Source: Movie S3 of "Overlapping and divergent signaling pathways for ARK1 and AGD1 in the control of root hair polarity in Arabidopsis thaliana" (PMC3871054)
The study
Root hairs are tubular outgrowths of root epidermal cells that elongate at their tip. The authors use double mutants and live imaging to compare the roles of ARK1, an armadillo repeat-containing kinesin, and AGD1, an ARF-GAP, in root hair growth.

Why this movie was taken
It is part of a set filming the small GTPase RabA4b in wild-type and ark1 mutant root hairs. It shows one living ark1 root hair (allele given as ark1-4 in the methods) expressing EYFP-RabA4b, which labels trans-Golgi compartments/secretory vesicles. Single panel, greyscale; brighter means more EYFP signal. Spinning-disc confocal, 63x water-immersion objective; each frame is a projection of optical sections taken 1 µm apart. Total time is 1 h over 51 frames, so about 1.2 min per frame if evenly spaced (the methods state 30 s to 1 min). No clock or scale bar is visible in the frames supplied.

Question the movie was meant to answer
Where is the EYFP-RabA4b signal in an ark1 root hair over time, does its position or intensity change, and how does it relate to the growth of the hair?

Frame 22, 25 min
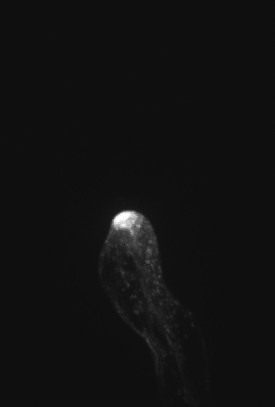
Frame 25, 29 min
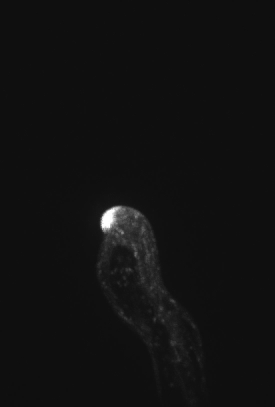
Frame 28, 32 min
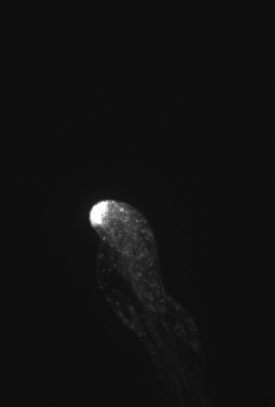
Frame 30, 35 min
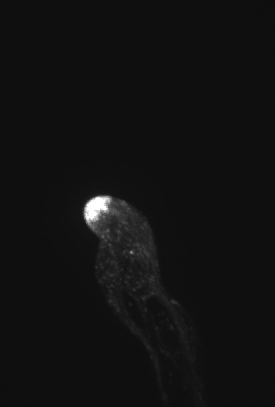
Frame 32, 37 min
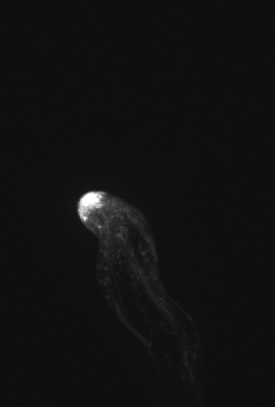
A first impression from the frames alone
The wall begins to turn level with, or slightly before, the RabA4b focus. Seen: at 24-25 min the dome already leans toward the old bulge while the pool is only slightly off-centre, and the pool becomes fully lateral by 29 min. At 40 min growth swings forward while the pool still lies mainly over the outer side, and the pool condenses on the old-apex side only by 42 min. A focus that steers growth should lead the wall. Inference: RabA4b compartments may follow a yielding wall, or wall and pool may both follow an unseen ROP or calcium domain. In that case the wandering focus in ark1 would be a consequence of axis instability rather than its cause. The lag is close to one frame interval and the late pool is saturated, so the lag itself is uncertain.

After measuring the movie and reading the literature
Vesicle cluster does not lead the hair's turns
In one wavy mutant root hair, the bright cluster of secretory compartments was level with or slightly behind the expanding wall in all three turns measured, clearly so in two of them, so it probably does not steer the turn by moving first.

A first limit: this is one hair with three turns, and no other movie offers a RabA4b-labelled hair that turns steadily. Faster imaging, or ROP2 and RabA4b together, is not available.

A wavy ark1 root hair changes direction repeatedly, and its RabA4b pool changes sides with it. Which moves first? The pool's glow invents a bulge if the wall is found by simple threshold, so I used a local-contrast outline that follows the wall and compared the direction of wall advance with that of the pool. At 24-25 min the pool is at 23-28 degrees left and growth at 41-51; they meet near 58 by 29 min. On the turn back, at 40 min, the pool is at 43 degrees and growth at 17. A third turn has the same order. So the wall is ahead in 3 of 3 turns, and the observation as worded is confirmed.

The size is less sure. Synthetic hairs with known timing show that the method recovers the sign of an imposed lead, but hairs with no lag also give a small wall lead. The wall-ahead angle exceeds every zero-lag simulation in 2 of 3 turns; the turn back does not. The fitted lag time, one to three frames, falls almost entirely within the range of zero-lag simulations, and the third turn is larger than even a two-frame lead produces, so something unmodelled, such as flank swelling, may contribute. Dome-centre motion gave a weaker lead, or none, in the first turn. Sway correction, clipping and sampling depth keep the sign. What I keep is that the pool is level with or behind the wall, probably by about a frame, and very unlikely to lead by a full frame.

The cause is untested. RabA4b marks stored compartments, not fusion, so secretion could still move first. A shared upstream patch is at least as plausible as a yielding wall: the Figure 5B legend says ROP2 shifts before growth turns in a wavy ark1 hair, but Movie S5 is too faint and swollen to time it.

The source paper already speaks to the order, and contradicts itself: its Results say relocalization was followed by a change in growth direction, while its Figure 4 legend says RabA4b typically follows that change. The pixels favour the legend. In pollen tubes, vesicles are cited as moving before a turn. What is left as new is only a measurement, in one hair, between two conflicting published sentences.

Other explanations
1) True lag near zero, with the apparent lead from geometry and coarse sampling: about 0.33. For: zero-lag hairs give 2-7 deg on average, and lags as low as -1.5 to -3.5 frames; turn 2. Against: turns 1 and 3 exceed all 14 and all 12 zero-lag simulations.
2) The pool moves first and steers growth (the paper's Results sentence): about 0.07. Against: opposite sign in 3 of 3 turns; 4 of 4 simulations with a 1-frame focus lead stay below the real angle in every turn. A focus lead well under a frame is not excluded.
3) Glow or saturation: real for a plain threshold, but not sufficient, as the local-contrast outline and clipping keep the sign.
4) Sway or flank broadening: partial. The shank drifts about 4 px left over frames 18-45; registration lowers turn 1 from 20 to 15 deg. Slow flank swelling was not modelled and may add to turns 1 and 3, both to the left.
5) Fusion site moves first while the stored pool lags: untested; RabA4b marks compartments, not fusion. If true, secretion could still cause the turn.

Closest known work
PMC3871054 (source, opened at passages; Figures 4 and 5 seen): nearest. Its Figure 4 legend states the same order for this sequence, its Results text the reverse; neither is measured in what I read. Left as new: only the measurement, in one hair, that favours the legend.
PMC5698331 (opened at passages): pollen tubes; active ROP1 shifts before turning, and its introduction cites exocytic vesicles moving to future growth sites before turning. Same question; different cell, guided turns and opposite order for vesicles.
PMC5371762 (abstract only, a check, not opened): lily pollen tubes; secretion anticipates growth rate. Rate, not direction.
Yoo et al. 2012 on agd1 (cited in the source; not found, not read): said to show similar RabA4b shifts.

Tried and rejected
Could not be run: a turning wild-type RabA4b hair (S1 does not turn), joint ROP2 and RabA4b imaging, sampling faster than about 1.2 min, more ark1 hairs; the 40-call limit is used up, so no simulations with flank swelling were added.
Rejected: fixed-threshold, half-maximum, first-maximum and weak local-contrast outlines; weighted-mean growth angle as sole evidence (possible flank and neck bias, replaced by peak-weighted backward growth); dome-centre velocity (gave a weaker or no lead in turn 1, and misreads that turn in simulation). Frames 1-10 set aside: shank drifts about 6.6 px left; in frames 7-17 the wall is also ahead, but that drift contaminates it, so it is not counted. S1 and S5 lag curves gave no stable result: S1 focus angle jumps by tens of degrees; S5 correlation changes sign between halves.

